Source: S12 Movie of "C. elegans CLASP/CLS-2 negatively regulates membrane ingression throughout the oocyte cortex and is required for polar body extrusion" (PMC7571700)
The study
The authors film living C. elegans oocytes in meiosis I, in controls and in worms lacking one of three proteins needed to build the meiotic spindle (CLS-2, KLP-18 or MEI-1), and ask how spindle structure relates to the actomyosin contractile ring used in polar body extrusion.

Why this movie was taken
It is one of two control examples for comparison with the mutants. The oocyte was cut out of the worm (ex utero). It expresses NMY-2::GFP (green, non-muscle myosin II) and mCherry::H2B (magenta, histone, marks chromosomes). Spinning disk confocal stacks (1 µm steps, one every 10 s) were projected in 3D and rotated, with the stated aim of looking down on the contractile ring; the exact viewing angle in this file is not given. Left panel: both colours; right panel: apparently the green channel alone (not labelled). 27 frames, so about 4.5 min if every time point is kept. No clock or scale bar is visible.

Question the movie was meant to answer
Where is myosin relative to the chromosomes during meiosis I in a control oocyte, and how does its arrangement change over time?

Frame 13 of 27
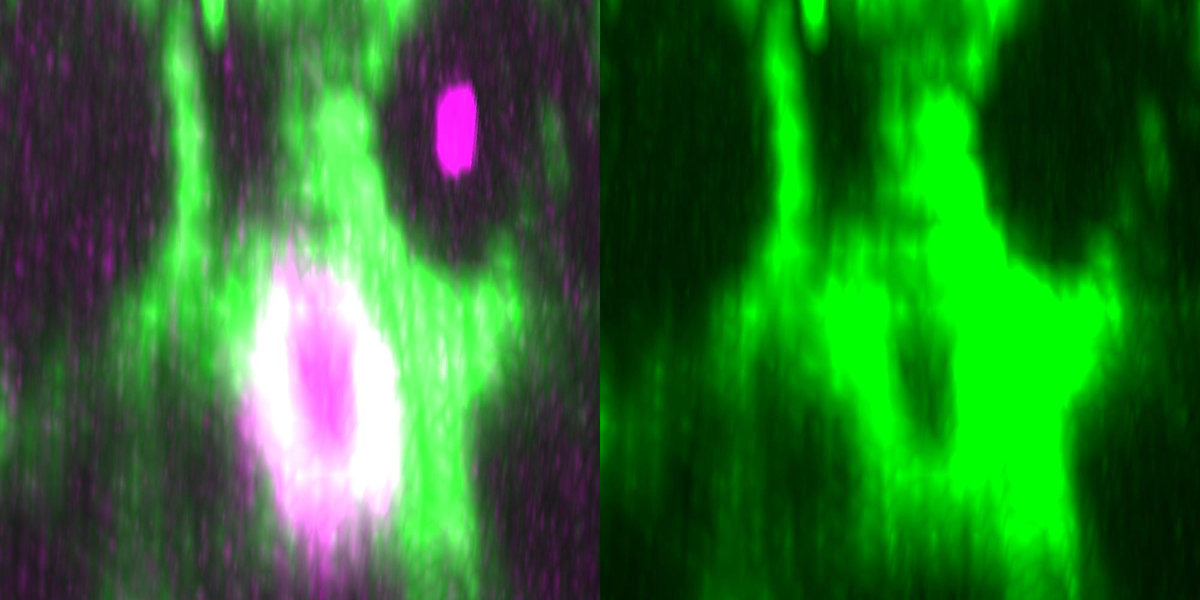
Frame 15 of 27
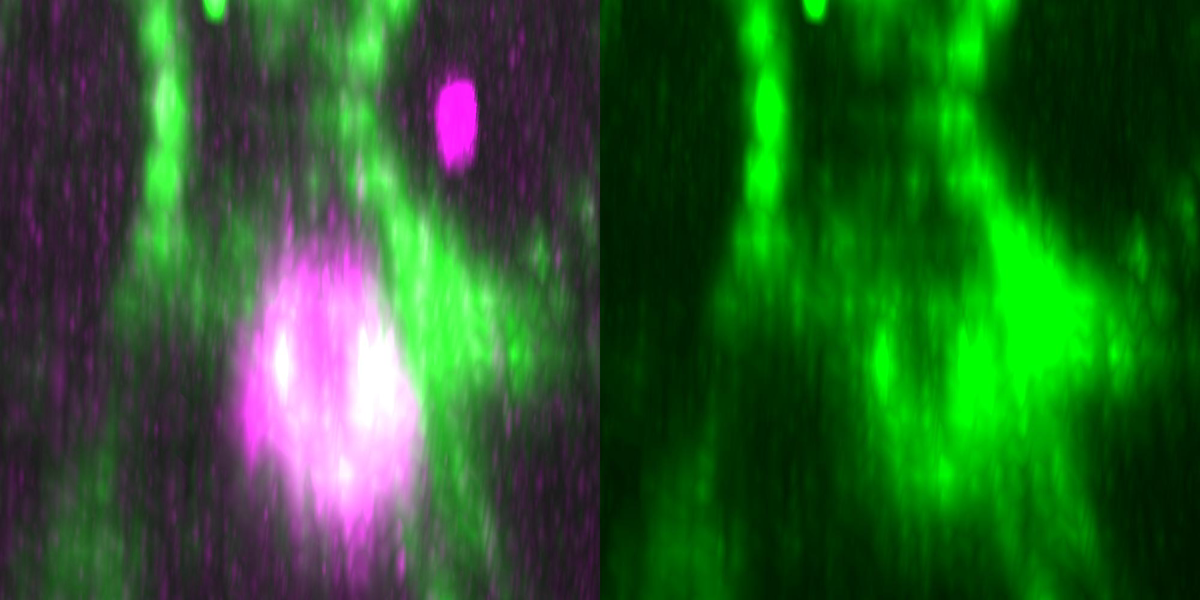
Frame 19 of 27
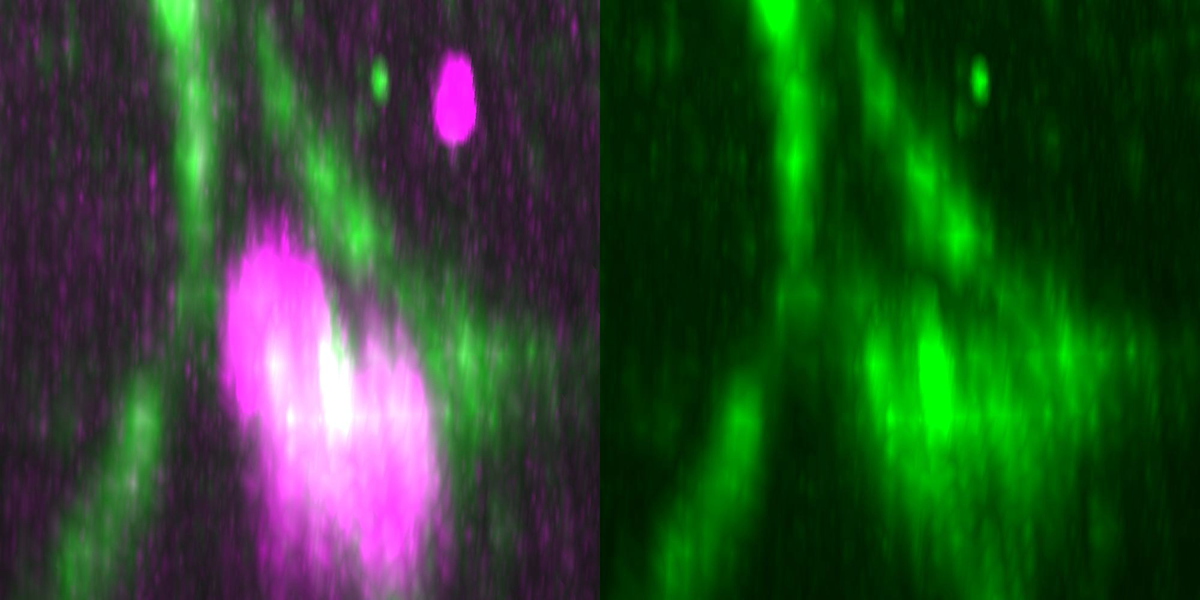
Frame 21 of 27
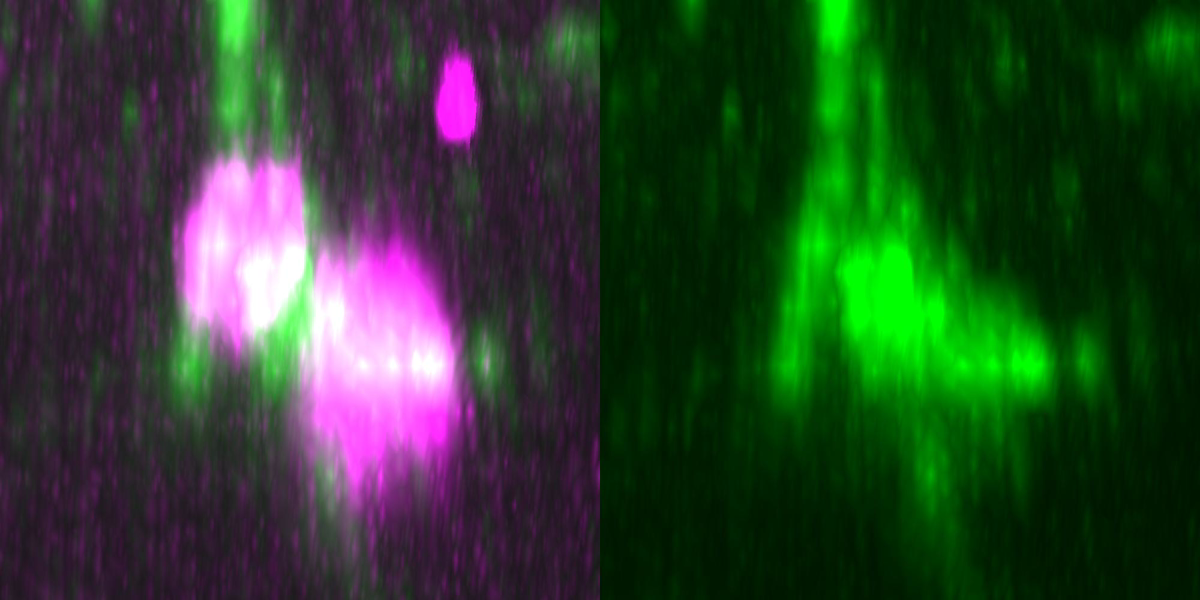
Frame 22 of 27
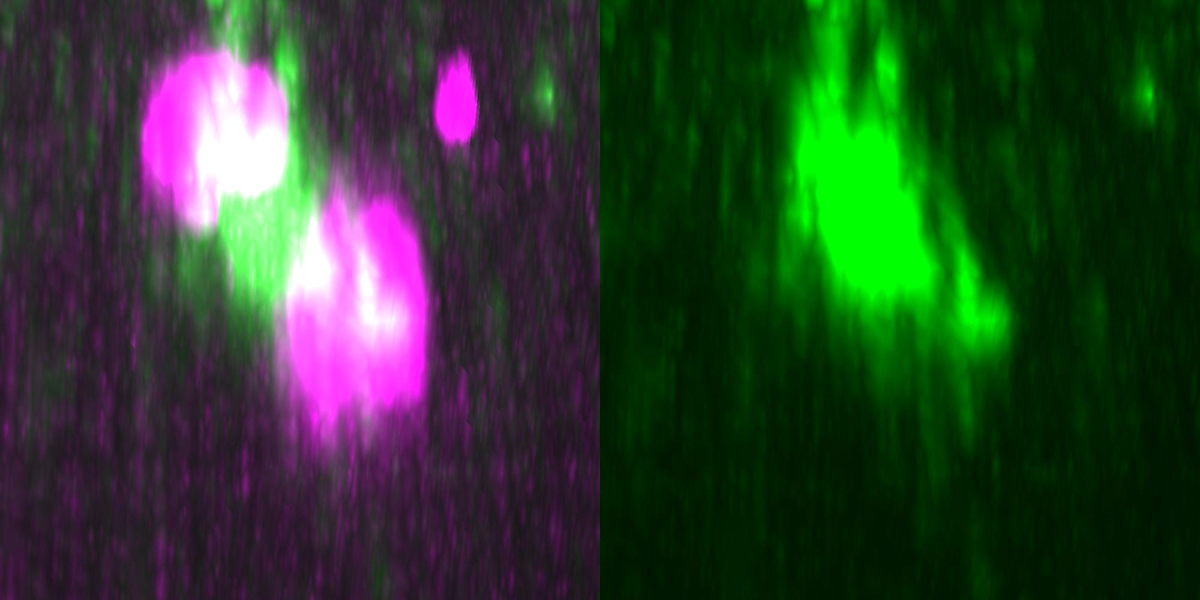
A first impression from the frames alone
The division apparatus seems to turn from face-on to side-on as the ring closes, then keeps swinging in one direction. Seen: through about frame 13 the ring looks open and nearly face-on. By frames 22-24 NMY-2 is a column seen side-on between two sets. The line joining the sets is about 50 degrees from the image vertical in frame 21, about 10 degrees in frame 24 and slightly past vertical in frames 26-27, all in one rotational sense. The small H2B-positive body barely moves meanwhile. Known: the meiotic spindle is expected end-on to the cortex in anaphase, so one fixed view should not show an open ring and then a side-on tube unless the axis turns. Inference: spindle, ring and cortex may tip over together during ingression, driven by uneven cortical tension or chiral cortical flow. Rolling of the excised oocyte is the main alternative. Angles are by eye and depend on correct depth scaling.

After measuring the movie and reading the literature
Worm egg's division apparatus can tip sideways
In some worm eggs pinching off a first polar body, the closing ring and the two chromosome sets start out pointing straight into the egg and then tip sideways, in one fully tracked egg until they lie along its surface, while other eggs in the same paper appear not to tip.

At anaphase of meiosis I the C. elegans spindle stands perpendicular to the oocyte surface, and a myosin ring passes the outer chromosomes to pinch between the two sets. The reader noticed that a movie meant to look down on this ring ends by looking at its side.

First, what is missing. The movie shows no oocyte outline, the raw stacks are not supplied, and no cortical tension was changed. Tilting and rolling therefore cannot be separated in this movie alone, and no cause was tested.

The change of view is real in this one oocyte. Through frame 18 the sets overlap (fitted centres 31-75 px apart); by frame 22 they are 213 px apart, with myosin as a column between them. From frame 21 to 27 the axis turns in the image from 47 to about 0 degrees, in two fits. One sense of turning from frame 13 is not shown, because the sets cannot be told apart before frame 19 and the fits disagree. The still H2B body does not help: similar bodies lie outside oocytes.

Other controls give support and limits. Both rotated controls opened, S11 and S19, go from ring to side-by-side sets. In S3, where the whole outline is visible and stays put, the axis moves from about +20 through 0 to -45 degrees relative to the oocyte long axis, then to about -76 between frames 27 and 29 as the deep furrow flattens. S4 goes only from +19 to -23, back to -18, before a set leaves the projection. So near-tangential tilt was measured in 1 of 2 unrotated movies. S2 Fig warns against generalising: by eye about 5 of 14 control rows end roughly perpendicular and about 4 roughly along the surface; Fig 3A also stays roughly perpendicular.

My explanation is real tilting in some oocytes, during ingression and again as the furrow flattens. In S12 the swing coincides with disappearance of peripheral myosin (0.28 to 0.014 of pixels). But S11 turns side-on before that loss and later overlaps again, and S19 turns while cables persist. Relaxation is not the sole trigger. Directions vary, and handedness is not testable. Rolling about the long axis could explain the late turn in S12.

The paper displays this oocyte (S7 Fig row 9) without describing a tilt in the passages read. The nearest other paper opened reports straight control spindles and myosin-dependent bending in crosslinker-depleted ones. What is left is a modest tilt seen in a few controls, whose ordinary cause is likely.

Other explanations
1. Rolling of the excised oocyte (about 20% as main cause in S12; low in S3). For: S12 shows no outline; similar H2B bodies lie outside the oocyte in S14 Fig, so the still body proves little; rolling about the long axis could give the late in-plane turn of f21-27. Against: in S3 the outline is fixed while the axis changes by about 77 deg after f7.
2. Growing separation under a fixed, slightly oblique view, no turn (about 15% in S12). For: the first view is not exactly end-on. Against: 50 deg in-plane change in f21-27; in S3 the angle goes 0 to -33 deg while separation is 29 to 33 px (f7-15).
3. Imaris viewpoint changing during the movie (under 5%). Against: landmark bodies do not sweep; S3 and S4 have no 3D rotation.
4. Independent movement of one set or loss of rigid connection (about 25% as contributor to the late part). For: S3 separation falls from 33 to 17 px (f15-26) and rises to 45 px; S11 separation also rises and falls.
5. Chiral cortical flow (about 5%). Final directions vary among S7 Fig rows, S11 and S19; handedness is not testable in arbitrarily rotated views.

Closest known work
PMC7571700 (source, opened): same data; the change is visible in S7 and Fig 4 but not described or measured in the passages read.
PMC10775986 (nearest other paper opened, passages only): control C. elegans anaphase spindles elongate 'with a straight trajectory'; spindles lacking two midzone crosslinkers bend, less so without NMY-2. Same: myosin contraction deforms the meiotic anaphase spindle. Differs: bending in mutants, not tilting of ring, tube and sets in controls. Left as new: a measured tilt in a few control oocytes, with mechanism untested.
PMC10569601 (opened, passages only): same lab, same rotated ring views; no tilt found in the passages; figures not viewed.
Abstract only: PMC8448345 (mouse spindle rotates from parallel to perpendicular, opposite direction and earlier), PMC6803361 (rotational cortical flow in compressed C. elegans embryos, mitosis), PMC7760350 (ascidian polar body tethering).
Not readable: Fabritius 2011 (PMC3201802). Dorn 2010 (actomyosin tube) not found in the search. Either could show the tilt.

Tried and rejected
S12 angles before frame 19: rejected, the fits disagree on one fused blob. H2B body as oocyte-fixed landmark: rejected, probably outside. Handedness: not testable. Ring closure timing: green saturated. S4 after f18: one set lost, angle not used. Loss of peripheral myosin as sole trigger: rejected by S11 and S19. Tilt to tangential in all controls: rejected by S2 Fig and Fig 3A.

